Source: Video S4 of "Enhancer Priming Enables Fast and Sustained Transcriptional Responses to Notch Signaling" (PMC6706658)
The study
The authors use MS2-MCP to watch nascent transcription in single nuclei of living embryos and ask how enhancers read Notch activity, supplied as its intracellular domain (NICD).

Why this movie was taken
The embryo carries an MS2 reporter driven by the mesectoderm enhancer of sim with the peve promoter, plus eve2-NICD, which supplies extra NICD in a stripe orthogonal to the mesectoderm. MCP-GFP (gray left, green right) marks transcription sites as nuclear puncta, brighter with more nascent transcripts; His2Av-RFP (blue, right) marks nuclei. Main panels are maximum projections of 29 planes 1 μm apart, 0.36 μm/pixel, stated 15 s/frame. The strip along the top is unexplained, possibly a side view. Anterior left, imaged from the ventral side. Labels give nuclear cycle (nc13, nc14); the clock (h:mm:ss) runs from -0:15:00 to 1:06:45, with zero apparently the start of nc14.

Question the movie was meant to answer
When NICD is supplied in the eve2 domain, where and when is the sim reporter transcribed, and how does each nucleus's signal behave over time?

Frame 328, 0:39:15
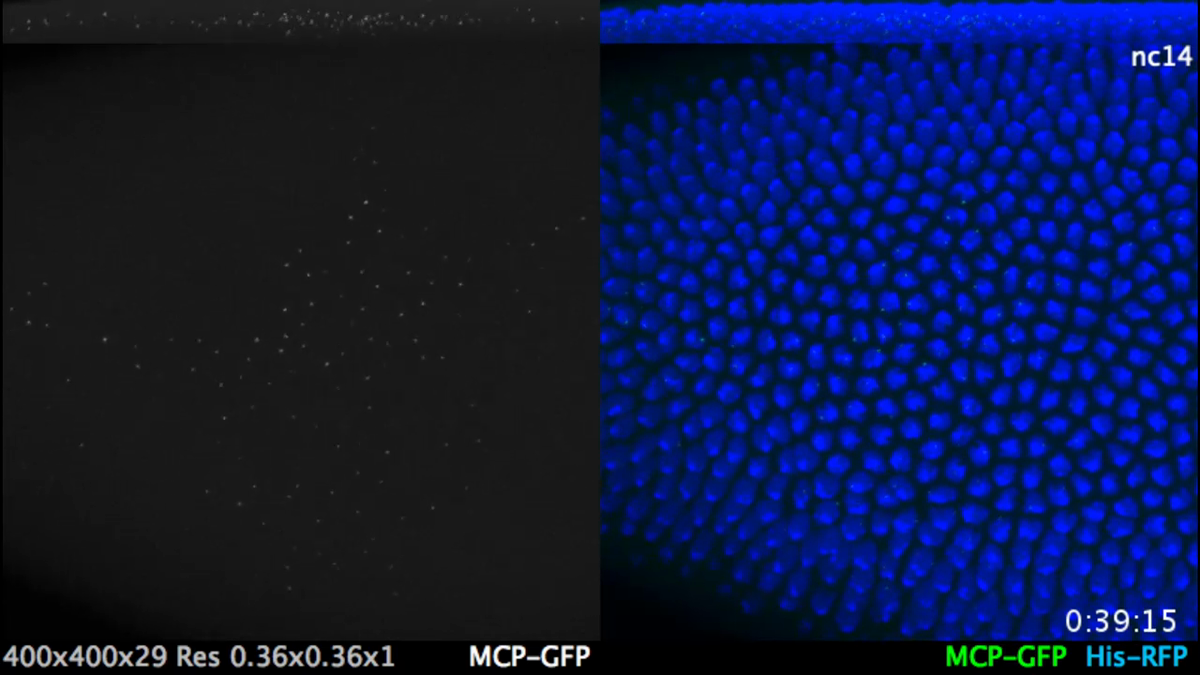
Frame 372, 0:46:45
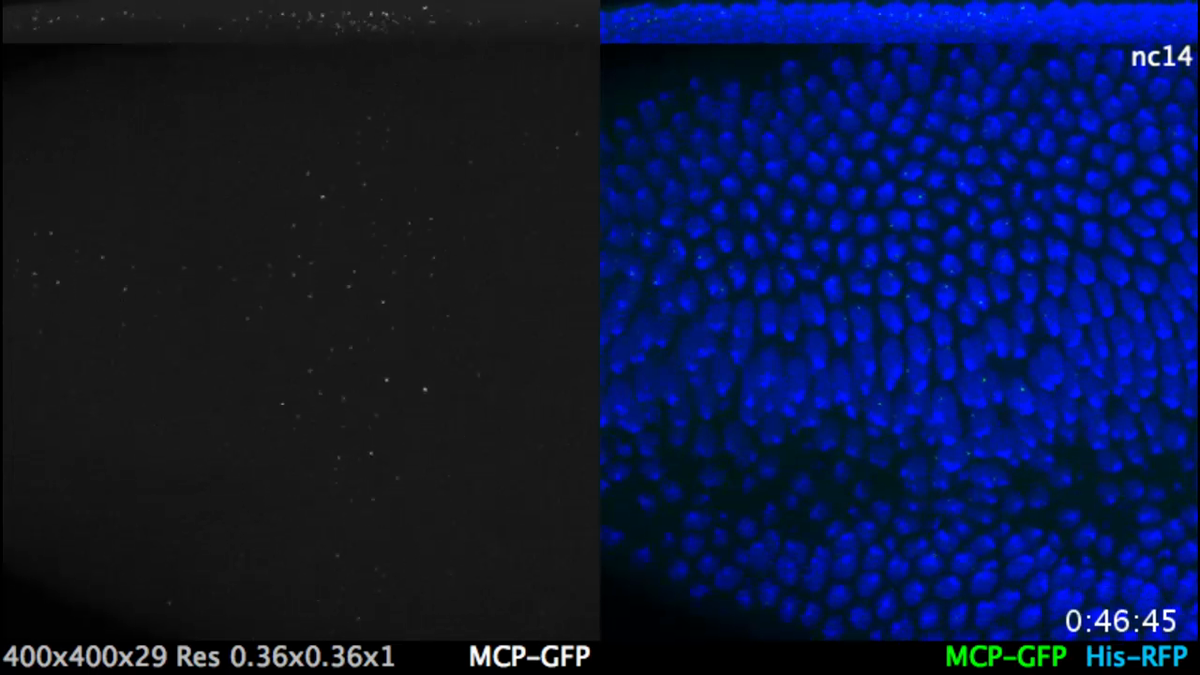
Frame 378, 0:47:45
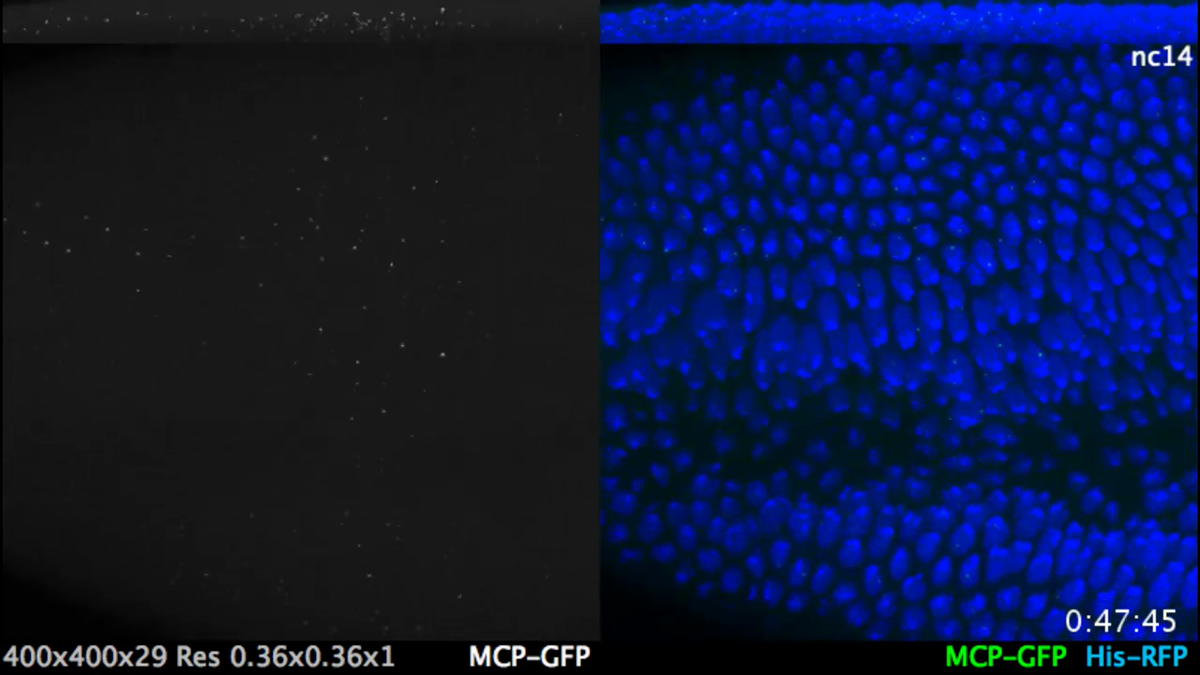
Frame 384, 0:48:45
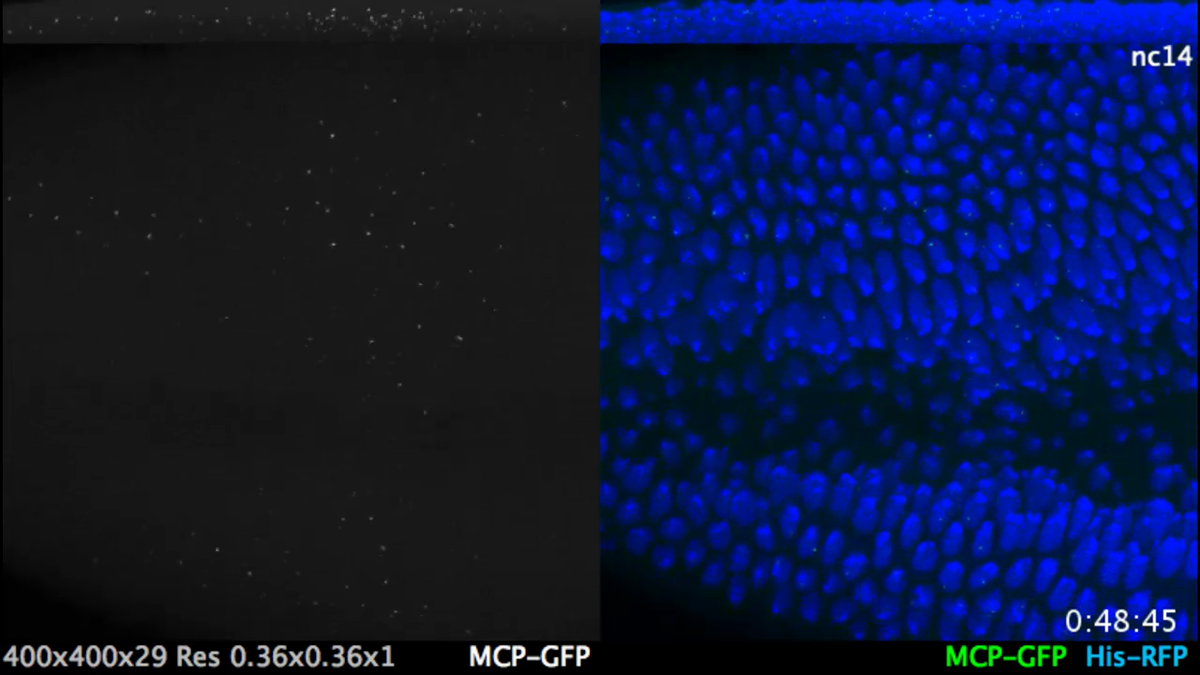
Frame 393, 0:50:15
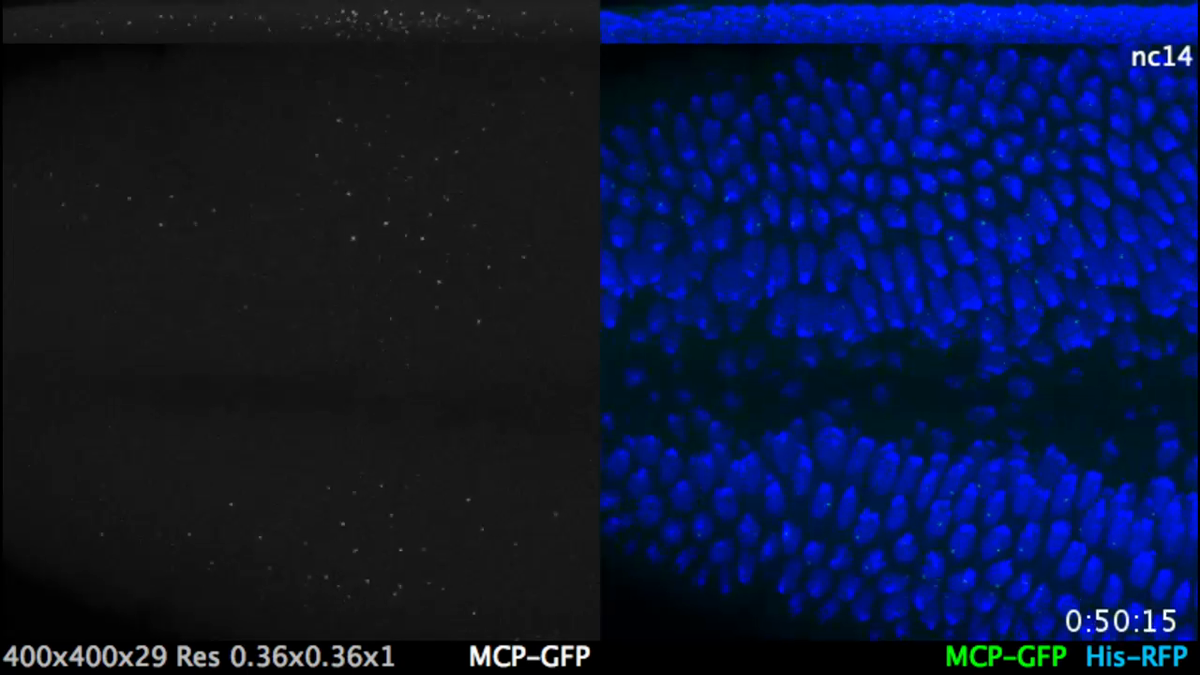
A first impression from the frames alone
The last nuclei bridging the furrow lie at the level of the NICD band. Seen: while the trough opens (0:43:15-0:47:45), it empties anteriorly and posteriorly first. A cluster of His2Av-RFP nuclei still spans it near its middle at 0:45:45-0:46:45 and is mostly gone by 0:48:45. This cluster shares its anteroposterior level with the MCP-GFP band. Established: Twist and Snail drive apical constriction, and sim is normally excluded from mesoderm. Inference: ectopic NICD may switch on Notch targets in presumptive mesoderm and locally delay constriction or sinking by a minute or two. Alternatives are ordinary unevenness of folding, tilt of the embryo, or altered cell packing left by the nearby patch of lost nuclei.

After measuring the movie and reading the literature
Last nuclei across the furrow, probably ordinary folding
In this one fly embryo a clump of nuclei is slowest to sink into the belly furrow where extra Notch signal is supplied, but both embryos filmed without extra Notch show a weaker last clump in the same part of the picture, so extra Notch has not been shown to cause it.

The claim that extra Notch causes this bridge does not hold up: both movies without an ectopic band have a last central remnant too. What is seen, in one embryo, is real. As the ventral furrow opens in this sim, eve2-NICD embryo, one cluster of nuclei stays in view while the trough beside it empties. At 0:47:45 the trough's His-RFP is 84 in the cluster's tenth of the panel and 54 just behind it. Those columns clear about 2.6-3.5 min after the earliest posterior ones. The anterior half of the claim is insecure, because the left trough starts outside the view or below imaging depth.

The coincidence with Notch is also seen. Bridge nuclei carry MS2 puncta, and the authors' tracked movie marks the same column as active.

The cause is untested, and the available comparisons mostly go against NICD. Video S2, without an ectopic band, opens at the left, then the right, with the last nuclei at x=345-405 and a lag of 1.5-2 min. Video S1, also without a band, has a fainter, briefer remnant in the same tenth (52 against 39 at frame 485). So the remnant appears in 2 of 2 such embryos, though weaker, and panel position is not a registered body position. In Video S3, the only other eve2-NICD embryo with a visible trough, late clearing begins near the band's anterior edge, as a NICD effect would predict, but nuclei behind the band are slower still. S6 hides the trough.

A second confound lies in the same place: a clump of displaced nuclei and a void at the start of nc14 track into, or beside, the bridge. NICD, old nuclear loss and the bridge overlap in this embryo and cannot be separated.

The best reading is ordinary axial unevenness seen through a fixed depth (about 70%). An added NICD delay remains possible (about 15%), since S4's remnant is the strongest. Uneven axial timing is known in normal embryos, though described as mid-region first (PMC9187723). Broad Notch gain of function lowers Twist and makes invagination irregular (PMC12898112), so a local delay would be a new case of a known kind. The source figures show NICD-driven mesoderm transcription but no furrow timing.

The deciding test, not possible here, is furrow depth registered to the cephalic furrow in NICD-positive embryos and NICD-free siblings; the paper counts 8 and 7 for sim.

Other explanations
1. NICD in mesoderm adds delay to constriction or sinking, about 15%. For: bridge nuclei lie in the band and transcribe sim; the S4 lag exceeds S2's by about 1-1.5 min; in S3 late clearing begins at x~270, near the anterior edge of the tracked band (x~262-500, estimated from S5); Notch gain of function is reported to lower Twist and give irregular, incomplete invagination (PMC12898112). Against: remnant in 2 of 2 embryos without a band; S3 nuclei behind the band are slowest (frame 348 tenths 39 33 31 34 34 39 49 55 54 71), so lateness is not confined to the band; n=1 bridge among 2 assessable NICD embryos; mechanism untested. 
2. Patch of lost or clumped nuclei from nc13/14, about 10%. For: a point on the clump at (330,470), frame 88, tracks to (362,396) at frame 372, in or at the upper edge of the bridge; a second beside the void tracks to (399,343), next to a dark hole in the upper lip. Against: nuclear counts per 60-px box there are ordinary at frames 150-330; tracking not validated cell by cell. It coincides with band and bridge, so it cannot be separated from NICD in this embryo. 
3. Display artefact alone (repeated frames, saturation), under 5%: the signal declines smoothly over about 20 frames at several thresholds.

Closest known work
PMC12898112 (opened by keyword), nearest: light-activated NICD drives sim in mesoderm and ectopic invaginations along the axis; Notch gain-of-function embryos have fewer Twist-positive cells (18 to 9) and irregular, incomplete invagination. Same: excess Notch and disturbed ventral furrow. Differs: broad NICD; no stripe-local delay in passages read. Left as new: only a possible local 1-1.5 min excess in one embryo, untested. 
PMC9187723 (opened): the normal furrow deepens at different rates along the axis, mid-region first, then spreads to the poles without a myosin wave. Same: uneven axial timing is normal. Differs: smooth mid-to-pole order, not a central remnant. 
PMC9183233 (opened): same reporters and eve2-NICD; asks how gastrulation raises transcription, the reverse direction; no eve2-NICD furrow delay in passages read. 
PMC6706658 (opened): source, as above.

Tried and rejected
First hand-in judged S1 by eye as lacking a bridge; a measured line profile shows a faint central remnant, so that statement is withdrawn. Minimum-path tracing of the trough ran into the dark corner in S4 and was replaced by a quadratic line with tracked drift; a re-fit at each frame agreed. The top strip was too compressed to show local depth. S3 clearing times and some S4 ones are censored. The ectopic division after gastrulation was set aside: divisions in view appear around 1:02-1:04 on the supplied sheets, after the bridge clears.

